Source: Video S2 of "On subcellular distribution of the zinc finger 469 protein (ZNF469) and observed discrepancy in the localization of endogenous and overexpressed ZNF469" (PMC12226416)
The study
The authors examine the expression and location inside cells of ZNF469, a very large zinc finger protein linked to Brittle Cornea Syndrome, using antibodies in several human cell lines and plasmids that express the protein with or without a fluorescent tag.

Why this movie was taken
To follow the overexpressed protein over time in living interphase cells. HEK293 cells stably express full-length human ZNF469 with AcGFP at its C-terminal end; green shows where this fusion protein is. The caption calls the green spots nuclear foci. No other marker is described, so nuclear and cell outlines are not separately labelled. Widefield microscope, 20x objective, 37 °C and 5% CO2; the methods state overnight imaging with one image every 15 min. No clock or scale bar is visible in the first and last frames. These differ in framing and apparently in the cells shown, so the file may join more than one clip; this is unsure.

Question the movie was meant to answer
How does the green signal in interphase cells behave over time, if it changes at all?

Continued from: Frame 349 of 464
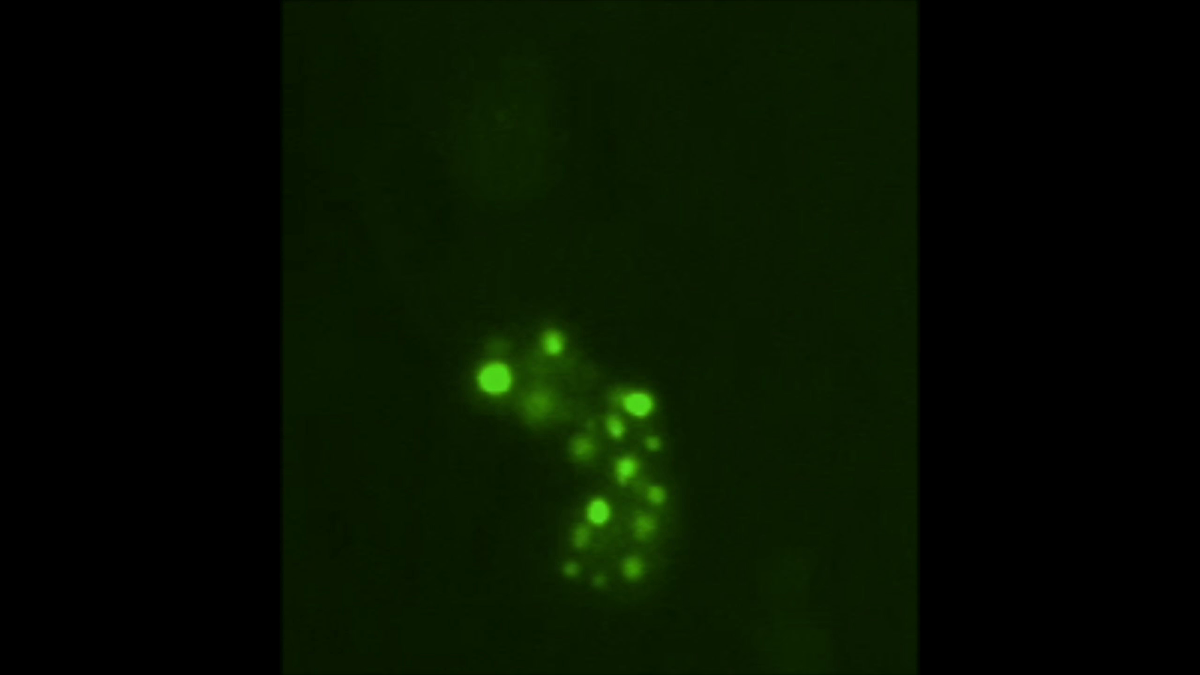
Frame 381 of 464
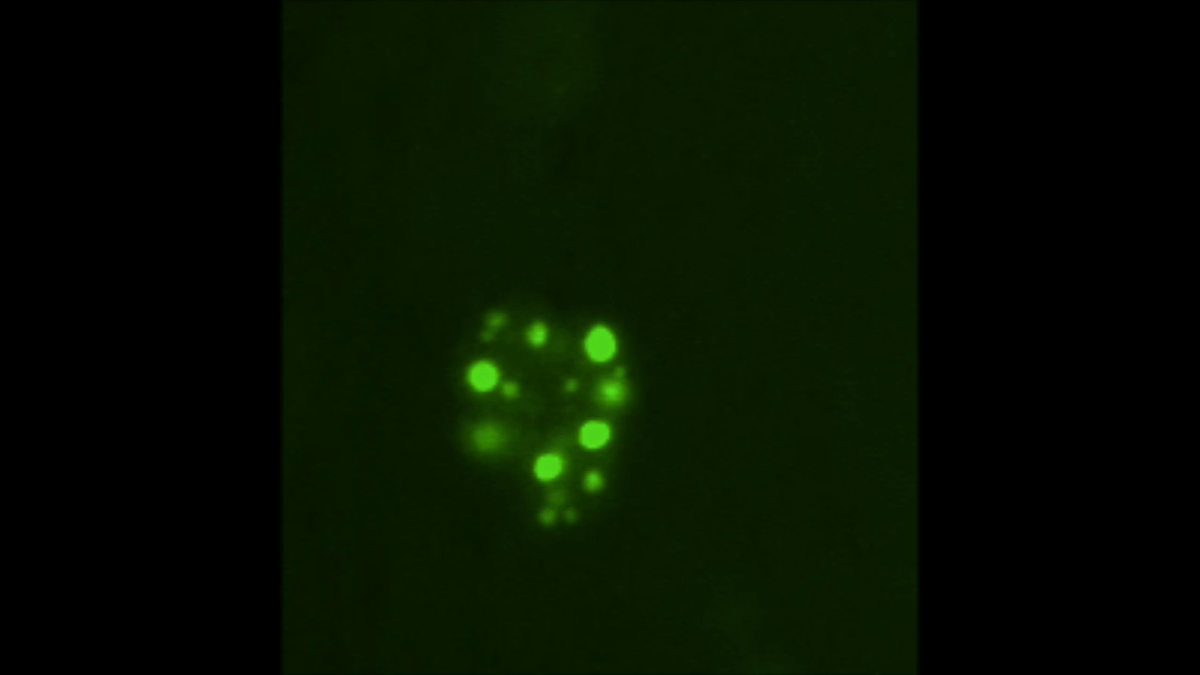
The fusion protein is probably coalescing again, this time at two places in the lowest nucleus, over roughly 75 minutes. Its brightest focus meets the fainter neighbour beside it, the pair forms a short chain, and within about one image this becomes a single oval that then rounds up. On the other side of that nucleus, two foci also touch, elongate and give way to one compact body. Two such sequences, each using up visible partners, suit liquid-like fusion, so this nucleus is not simply breaking its foci apart, as the earlier fragmentation suggested. Rotation could still align some foci in depth, and overall brightening late on exaggerates the merged bodies' size.

The small foci nearby persist, so there is no clear sign that larger bodies grow by draining them. The merged body in the nucleus above stays single, while the uppermost nucleus's two main foci stay apart. The blurred patch beneath those two remains, compact and unsharp, more like a body out of focus than dispersing protein. The nuclei pack into a rounder cluster, with no division visible.

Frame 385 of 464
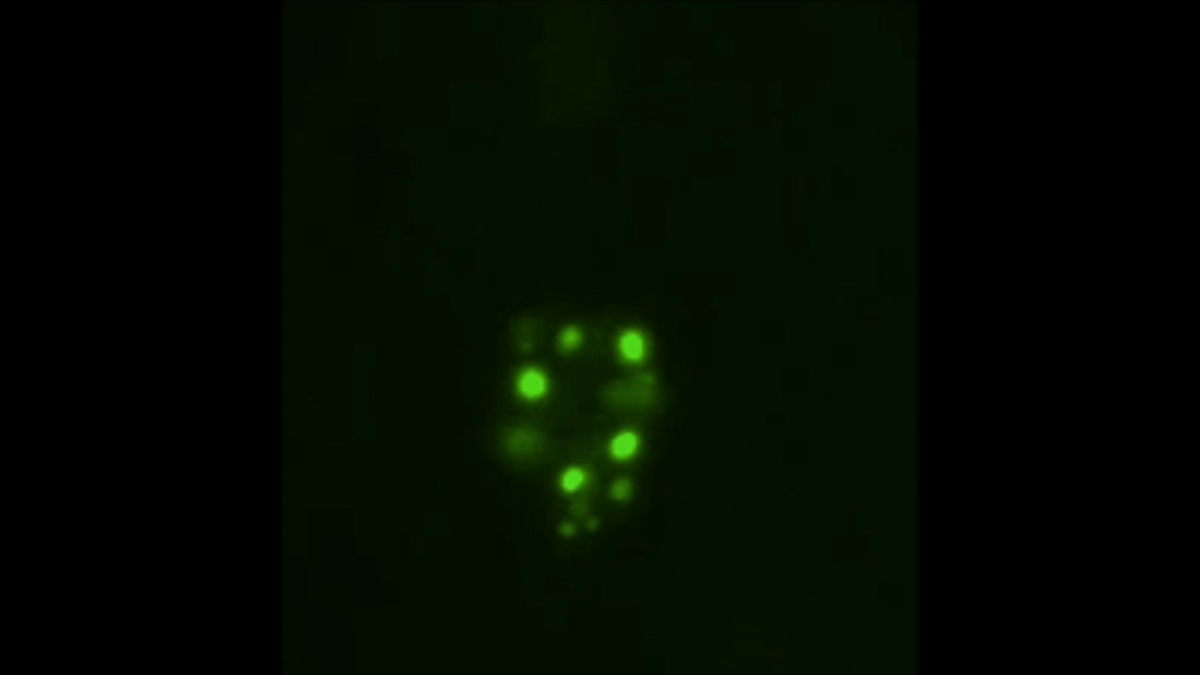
The fusion protein stays in its four large foci over probably a single image, while the cluster of cells shifts together by about one to two focus widths. Because most foci keep their relative positions, the cells or the stage moved, rather than each focus independently.

One local change stands out. The bright focus on the cluster's left side moves further inward than its surroundings, to where its small neighbour would now lie, and that neighbour is no longer distinguishable. Absorption would fit, but so would overlap; the neighbour reappearing would favour overlap. On the opposite side, a moderately bright focus loses its core and spreads into a broad patch while the large foci above and below stay compact, suggesting that it left the focal plane or began to disperse.

The two recently merged bodies remain single but are still oval, so they had not settled into spheres. Background and foci dim together, so their smaller apparent size does not show protein loss.

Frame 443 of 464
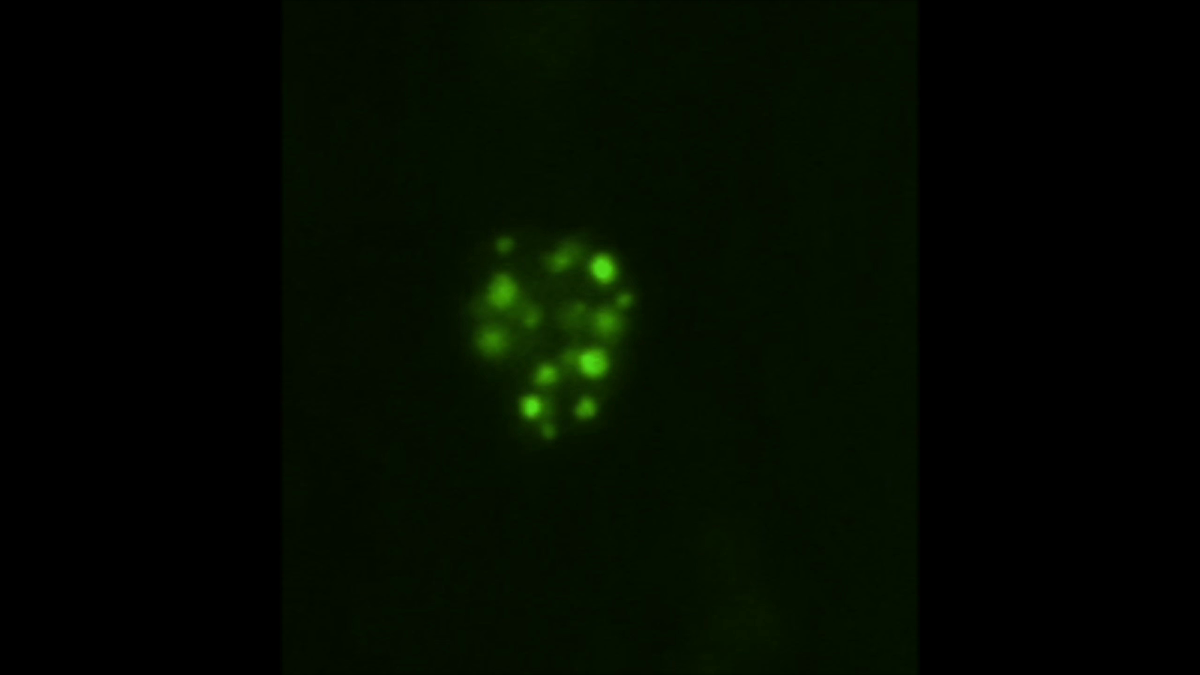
The fusion protein probably keeps coalescing on a small scale at the base of the cluster over a little more than two hours. In the lowest nucleus, several small foci gather into a touching pair, then give way within an image or two to one brighter oval, which rounds up and leaves a single small focus beside it. The survivor brightens while its neighbours disappear, as fusion of liquid-like bodies predicts, though overlap in depth remains possible.

The two broad patches on opposite sides of the cluster sharpen into compact foci, so both had more likely left the focal plane than dispersed. One of them is probably what remained of the right-hand nucleus's long-lived haze. The bright left-hand focus then blurs while the one below it stays compact for a time, consistent with nuclei tilting or moving in depth. A faint focus inward of it becomes visible again, about where its small neighbour used to be, so the apparent absorption there was more likely overlap.

The large body in the lowest nucleus becomes two-lobed, then compact again, which rotation or incomplete fusion could explain. The upper merged body stays single. More foci are visible late, but refocusing could reveal them, so new assembly is unproven. No division appears.

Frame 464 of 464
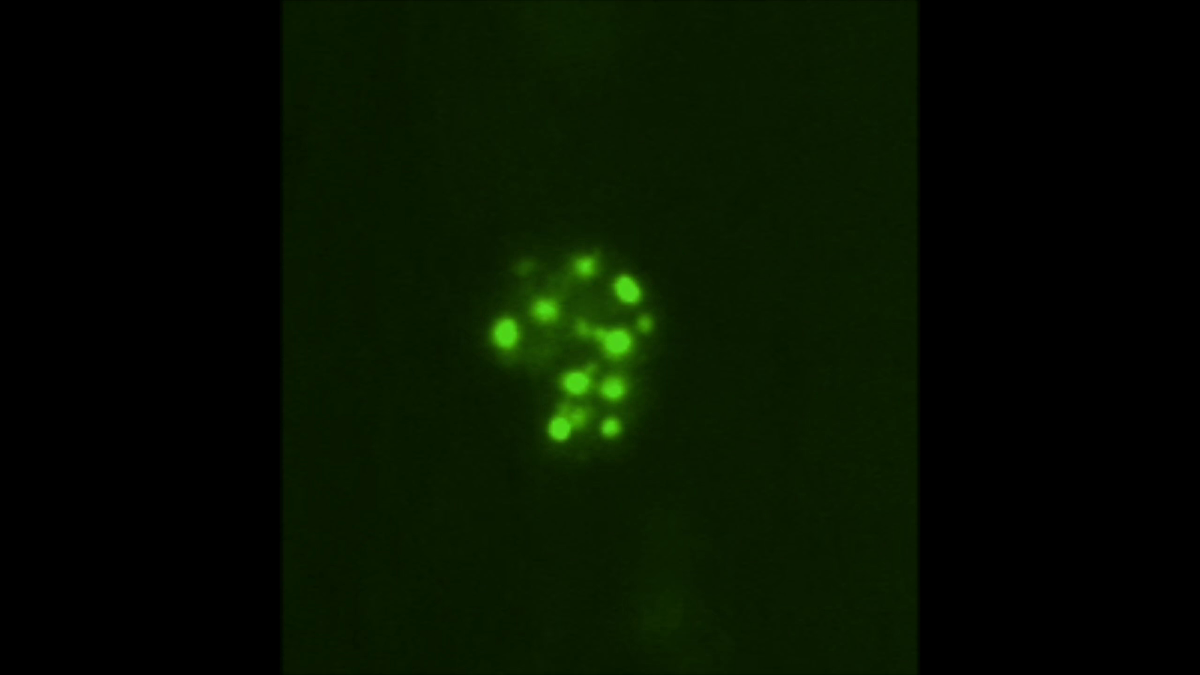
The fusion protein ends the movie still in foci, but one large body comes apart over about the last half hour. In the lower lobe of the cluster, that body widens into two touching lobes. In the final image its bright area has roughly halved, while that of its fainter inner neighbour has nearly doubled, at unchanged background. Part of the body may have split off and joined the neighbour within about 15 min. Alternatively, foci stacked in depth slid past one another, so its compact shape in the last note did not show completed fusion.

At the base, a faint focus reappears beside the bright one that seemed to have absorbed its neighbours, touches it and then lies next to it again, so that earlier merger may have been overlap. The lowest tiny focus also disappears, through absorption, overlap or defocus. The blurred left-hand focus becomes compact again, so it had left focus rather than dissolved; overall brightening exaggerates its gain.

Throughout, ZNF469-AcGFP has persisted as mobile foci that meet, separate and probably sometimes fuse. Liquid-like behaviour fits but is unproven, and I saw no division.

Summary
HEK293 cells concentrate ZNF469-AcGFP into a few bright foci, within a faint haze that probably marks each nucleus. Binding to chromatin, RNA or other proteins, self-condensation, or overexpression-driven aggregation could hold it there. A new image appears every six movie frames; at 15 min per image the 78 images span about 19 h.

Foci persist from start to end while moving, partly because nuclei seem to rotate and cells crowd together. At about 7.5–8 h (within frames 163–205), two large foci in one nucleus meet and become one body that stays single afterward. Similar joining follows in the uppermost nucleus at about 11 h (frames 235–289) and in the lowest at about 15 h (frames 349–381). Other contacts end in separation. In one nucleus, two large bodies form a chain that breaks into about ten small foci near 11 h, but a compact bright body is back within about half an hour. One nucleus is hazy for hours; three foci reappear in it briefly at about 4 h, and a patch probably belonging to it sharpens into a focus near the end, so defocus is likelier than dispersal. Another large body comes apart in the last half hour. No division is visible.

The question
The movie answers partly. ZNF469-AcGFP clearly stays in foci, but their arrangement, shape and apparent number change over hours (compare frames 1, 133, 235, 381 and 464). The best case for fusion is frames 163–205, because the joined body remains single; frames 235–289 and 349–381 add support. Frames 289–349 and 443–464 show joined or touching foci separating, so contact is not always fusion.

Liquid-like behaviour is therefore plausible, not shown: single-plane imaging cannot exclude rotation or overlap, and 15 min is too slow to resolve joining or rounding. Brightness jumps with the background, but among images of similar background the cluster's summed signal stays within about 10% of its mean, so large net gain or loss of protein is unlikely; saturated foci could hide smaller changes. Nuclear location rests on the caption.

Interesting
First, foci often touch and part, and small foci persist beside large ones. Slow internal dynamics, resistant surfaces or chromatin could limit coalescence; in simulations of nucleoli, the chromatin network raises a barrier to droplet merging (PMC8613291). Confidence is moderate for persistence, low for cause. Fast three-dimensional imaging with labelled chromatin, plus half-bleach FRAP, would test this.

Second, foci are not the only state of this fusion protein. In the companion movie of the same stable line, an interphase cell holds the signal mostly spread through its rounded main body, with one broad brighter region, before it divides. Faint neighbouring cells here also show mostly even signal with a few tiny puncta. Large foci may need a high protein level or a particular cell state. Confidence is low, because brightness in the two movies may not be comparable and the neighbours may be poorly focused. Relating focus volume to total AcGFP per nucleus, with a cell-cycle reporter, would test it.

Third, none of the four nuclei visibly divides in about 19 h, although the companion movie shows that cells of this line can. Large foci might go with a slower cycle, but 19 h may be shorter than one cycle and interphase cells may have been chosen. Confidence is low. Comparing division rates of cells with and without foci, and of AcGFP-only cells, would test it.

